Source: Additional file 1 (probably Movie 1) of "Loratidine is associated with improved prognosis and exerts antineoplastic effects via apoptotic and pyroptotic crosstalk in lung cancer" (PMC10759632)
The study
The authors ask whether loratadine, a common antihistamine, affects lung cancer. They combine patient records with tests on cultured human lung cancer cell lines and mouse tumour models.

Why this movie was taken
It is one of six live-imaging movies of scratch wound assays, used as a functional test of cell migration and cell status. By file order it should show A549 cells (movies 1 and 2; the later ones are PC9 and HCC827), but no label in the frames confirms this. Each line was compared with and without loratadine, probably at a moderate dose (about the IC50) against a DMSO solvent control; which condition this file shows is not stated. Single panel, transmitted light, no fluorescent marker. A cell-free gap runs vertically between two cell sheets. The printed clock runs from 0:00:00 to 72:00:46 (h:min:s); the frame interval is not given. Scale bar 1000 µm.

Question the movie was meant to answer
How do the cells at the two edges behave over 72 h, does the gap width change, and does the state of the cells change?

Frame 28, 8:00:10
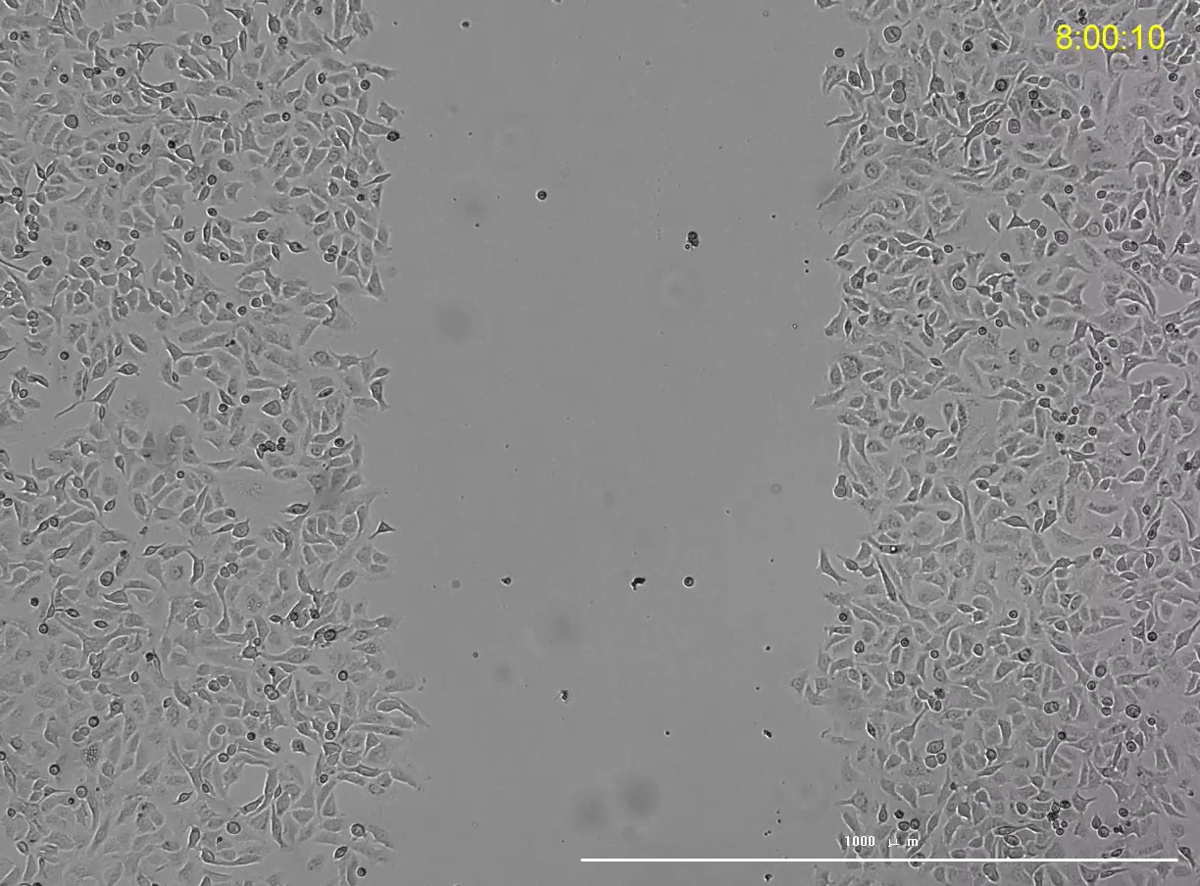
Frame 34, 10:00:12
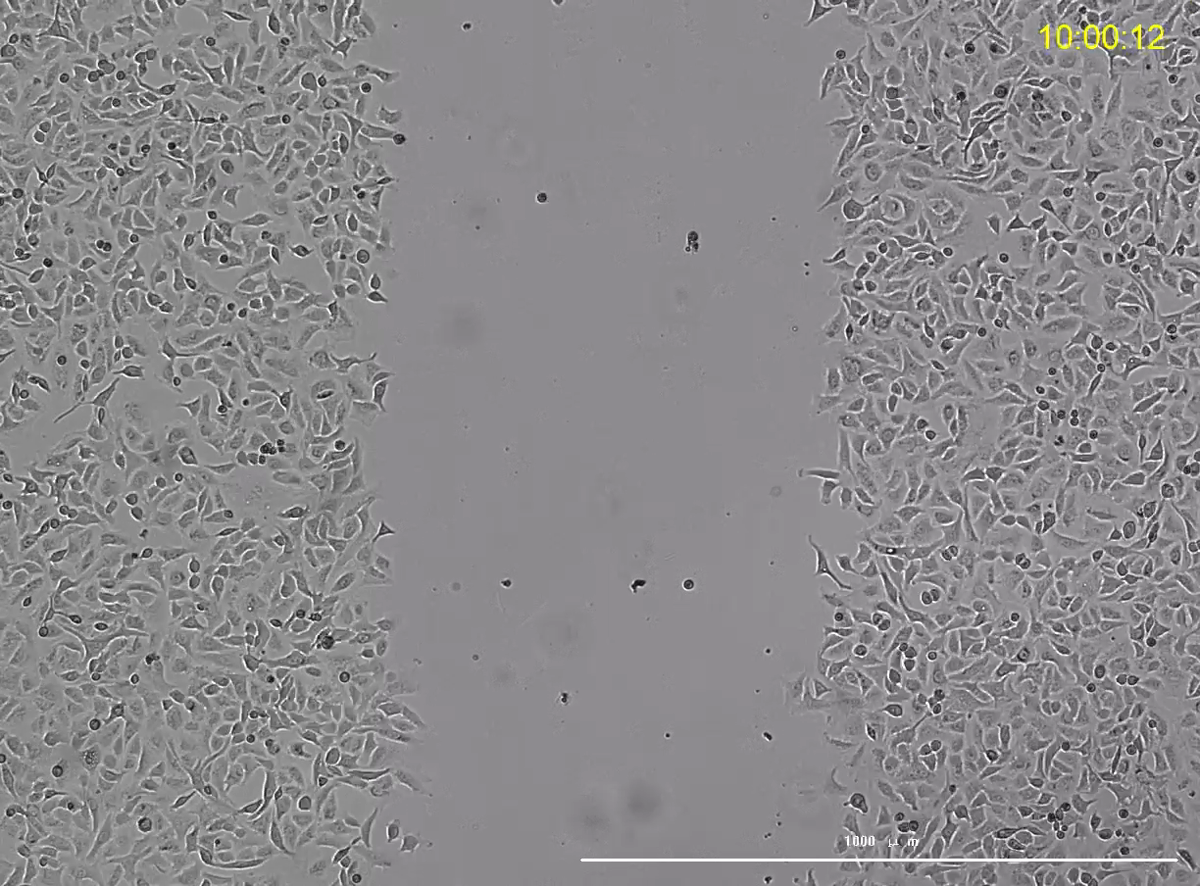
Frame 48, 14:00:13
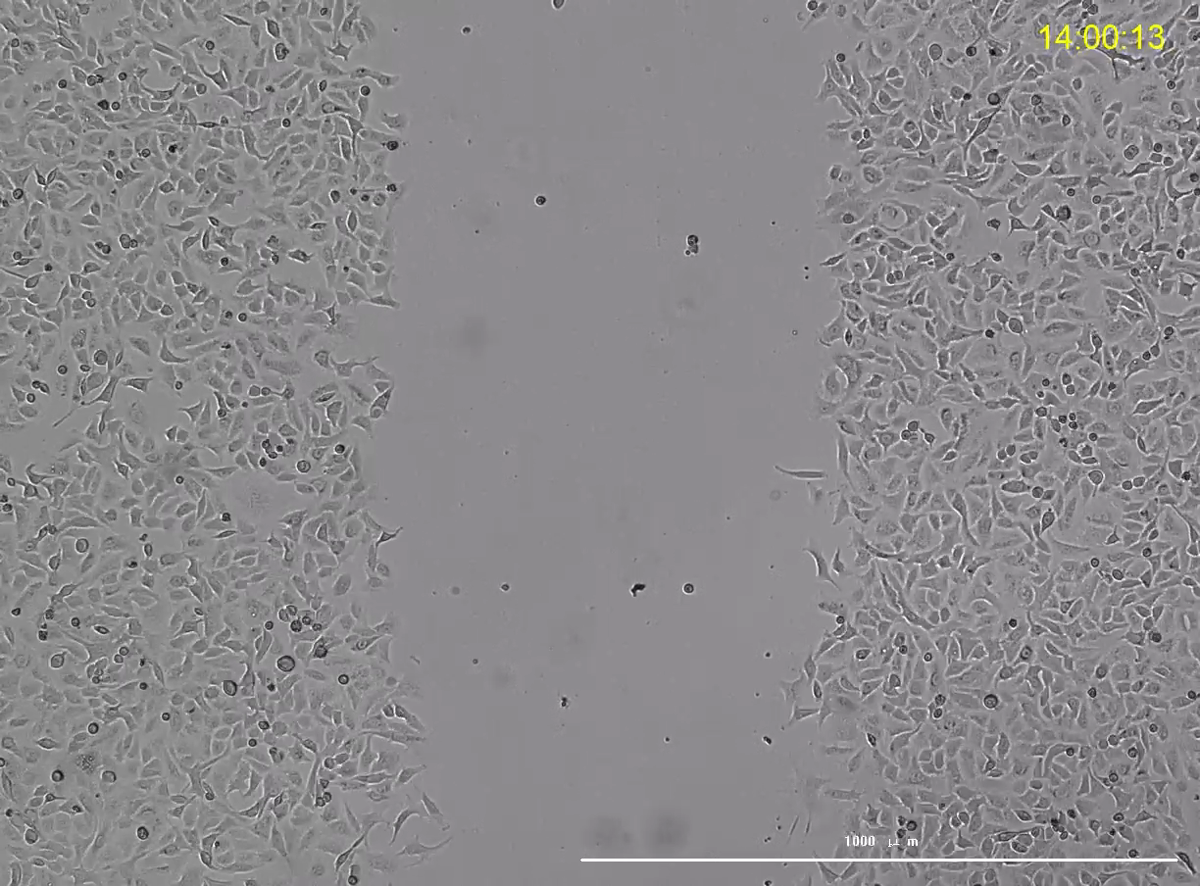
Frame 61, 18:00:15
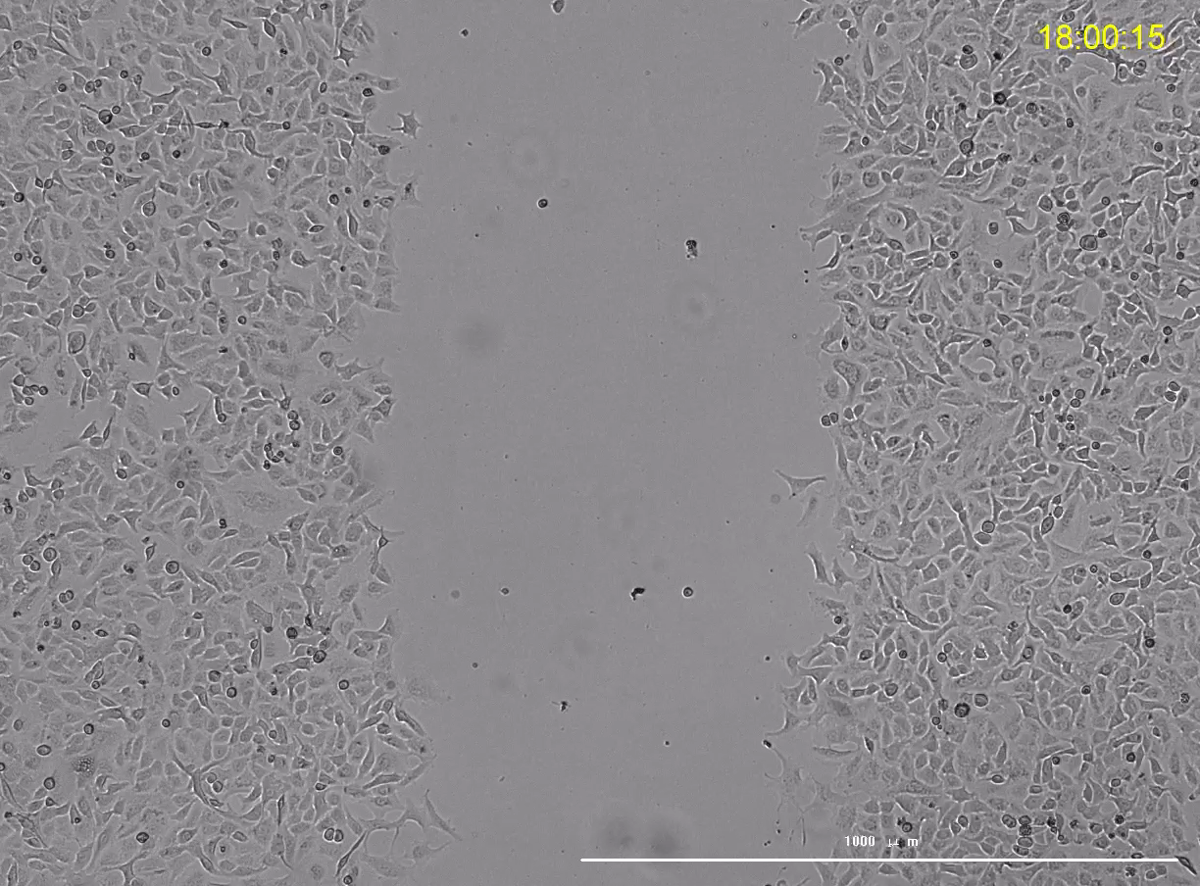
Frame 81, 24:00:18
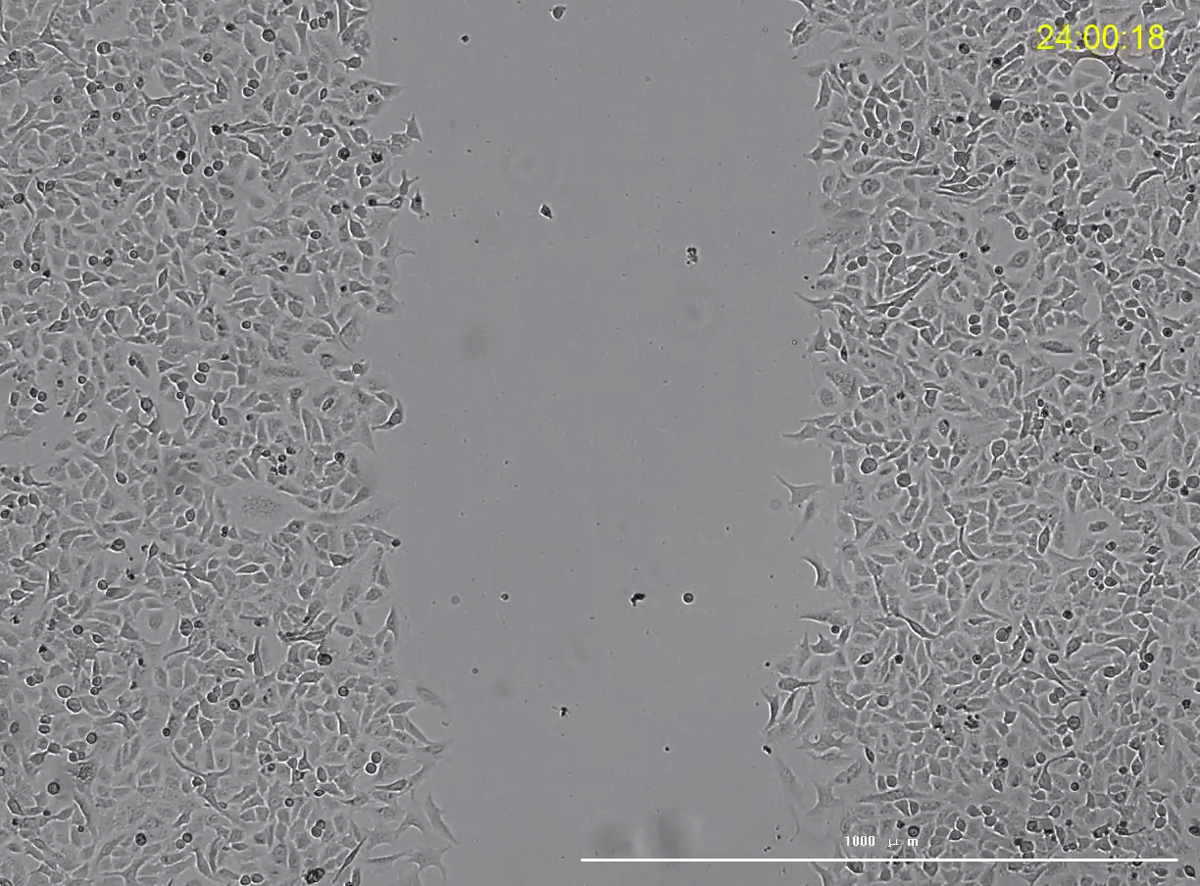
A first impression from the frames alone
One post-mitotic daughter may have founded a persistent multicellular finger. Seen: a border cell rounds at 8 h and is a pair at 9 h. By 10 h one daughter is a thin spindle out on bare substrate. From about 45 h to 72 h roughly the same stretch of margin carries a fan of elongated, roughly parallel cells, the most conspicuous group on that front. Divisions were noted in this neighbourhood at about 27-30, 45, 61-62 and 66-67 h. Inference: the finger may be largely one clone, built by a leader that keeps cycling, rather than by followers recruited from the sheet. It would then be a local exception to the weakly coupled advance seen elsewhere. Known leader-cell models usually stress recruited followers and mechanical selection. Lineage was not tracked continuously, and images are about 1 h apart.

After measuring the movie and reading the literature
The finger came from other, neighbouring border cells
Following cells hour by hour in one movie shows that the daughter cell which crawled out early did not found the finger-like group seen later; that group began about 110 µm away from at least two other border cells, so it is not a single family.

Limits first: this is one finger in one movie, followed by eye in hourly unlabelled images. Clone numbers in other stretches and heading correlation were not measured, and a division block or multicolour label is not available here.

The first reader saw a border cell divide at 8-9 h, one daughter crawl out as a thin spindle, and a fan of elongated cells later on what looked like the same stretch. The suggestion was that this daughter founded the fan. Both events are real, but they are different places and, within the recording, different families.

I reduced the file to its 73 hourly images and corrected about 25 px of stage drift. The 8 h cell gives the spindle at 10 h, which forks by 16-18 h. Its sister divides at about 28 h and the fork at 30 h. At 31 h, 4 of 4 descendants lie outside the fan; at 45 h three are still attributed to that stretch, one of them uncertainly. That stretch leads by 66-74 µm at 12-18 h but has no sustained lead from 30 h.

The fan starts about 110 µm away. Another border cell divides at 18 h and its daughters move out together. A neighbouring border cell divides at 28 h and its front daughter joins. At 31 h, 2 of 3 fan cells come from the first founder, 1 of 3 from the second and 0 of 3 from the spindle. All three mothers are separate cells at 0-3 h; ancestry before that is unknown. Later divisions at 39, 45 and 62 h give a tip I read at 63-65 h as 4 of 6 and 2 of 6, less securely because identities blur after 50 h. A third border cell lies alongside. The fan's lead grows to 57 µm by 72 h, so its prominence is genuine.

The first reader's own refutation test, several border founders, is met. Against a purely ordinary reading, one family probably dominates and the lead is real. Against anything special, two control stretches show roughly 4-6 divisions each versus about 7 (approximate). An automatic detector missed all seven known divisions and was discarded. Local proliferation at a free edge is the simplest account; why this group leads is untested.

The loratadine A549 movie shows little advance and no finger. The other two movies viewed were not lineage-tracked. The paper reports migrated area only. The nearest paper opened, PMC5437311, studies purified lung cancer leaders in 3D, not finger founders in a scratch.

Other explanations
(1) The 8 h daughter founded the fan. FOR: nearby on the same margin, and the fork also divides. AGAINST: fork and fan founders coexist from 18-19 h, and 0 of 3 fan cells at 31 h trace to P. Likelihood 0.03.
(2) The fan is one clone from a different founder, F. FOR: 2 of 3 fan cells at 31 h and a read 4 of 6 at 63-65 h. AGAINST: 1 of 3 and 2 of 6 come from C, separate since 0 h. Strict single clone since 0 h: 0.05.
(3) Followers recruited from the sheet. FOR: C1 joins from behind at 28-30 h. AGAINST: C was at the border, not the interior, and most tip cells arise by division within the group. Partly right.
(4) Ordinary border proliferation with no special clonality here. FOR: by eye, roughly 4-6 divisions in each of 2 control stretches of 90 px against about 7 in and beside the fan; the fork's family also gave four cells locally by 31 h. AGAINST: the fan really leads by up to 57 µm, which this does not by itself explain. Likelihood 0.7. Not a formal test: counts are approximate and areas not strictly matched.
(5) Artefact of drift or repeated frames. Drift (25 px) is less than the 65 px separation and was corrected; repeats removed. Excluded for the main result.

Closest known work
Nearest opened: PMC5437311 (passages), H1299 lung cancer leader and follower cells. Same: lung cancer line, leaders, division examined. Differs: 3D invasion with purified leaders that grow slowly and show mitotic defects in about 70% of leader cells alone, nearly abolished by followers; it does not trace the founders of a 2D finger in the passages read.
PMC6110746 (opened by keyword): follower mechanics select leaders at an epithelial margin; the keyword hits contained nothing on clones or divisions.
Openings only, not read: PMC11023636, PMC4776176, PMC4208362, PMC13568528.
Ten-search limit: checks gave no direct match, which is not proof of absence.
Left as new: only a founder count for one finger, with no general claim.

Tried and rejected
Automatic mitosis detector: found 0 of 7 divisions visible by eye at every threshold, so its zero counts were discarded and divisions counted by eye. Front profile is unreliable near the scale bar and was cut at y 800. Tests the clonal claim needs but that were not done or cannot be done here: clone counts in other stretches, heading correlation against flat margin (not measured), multicolour labels, shorter intervals, a division block.

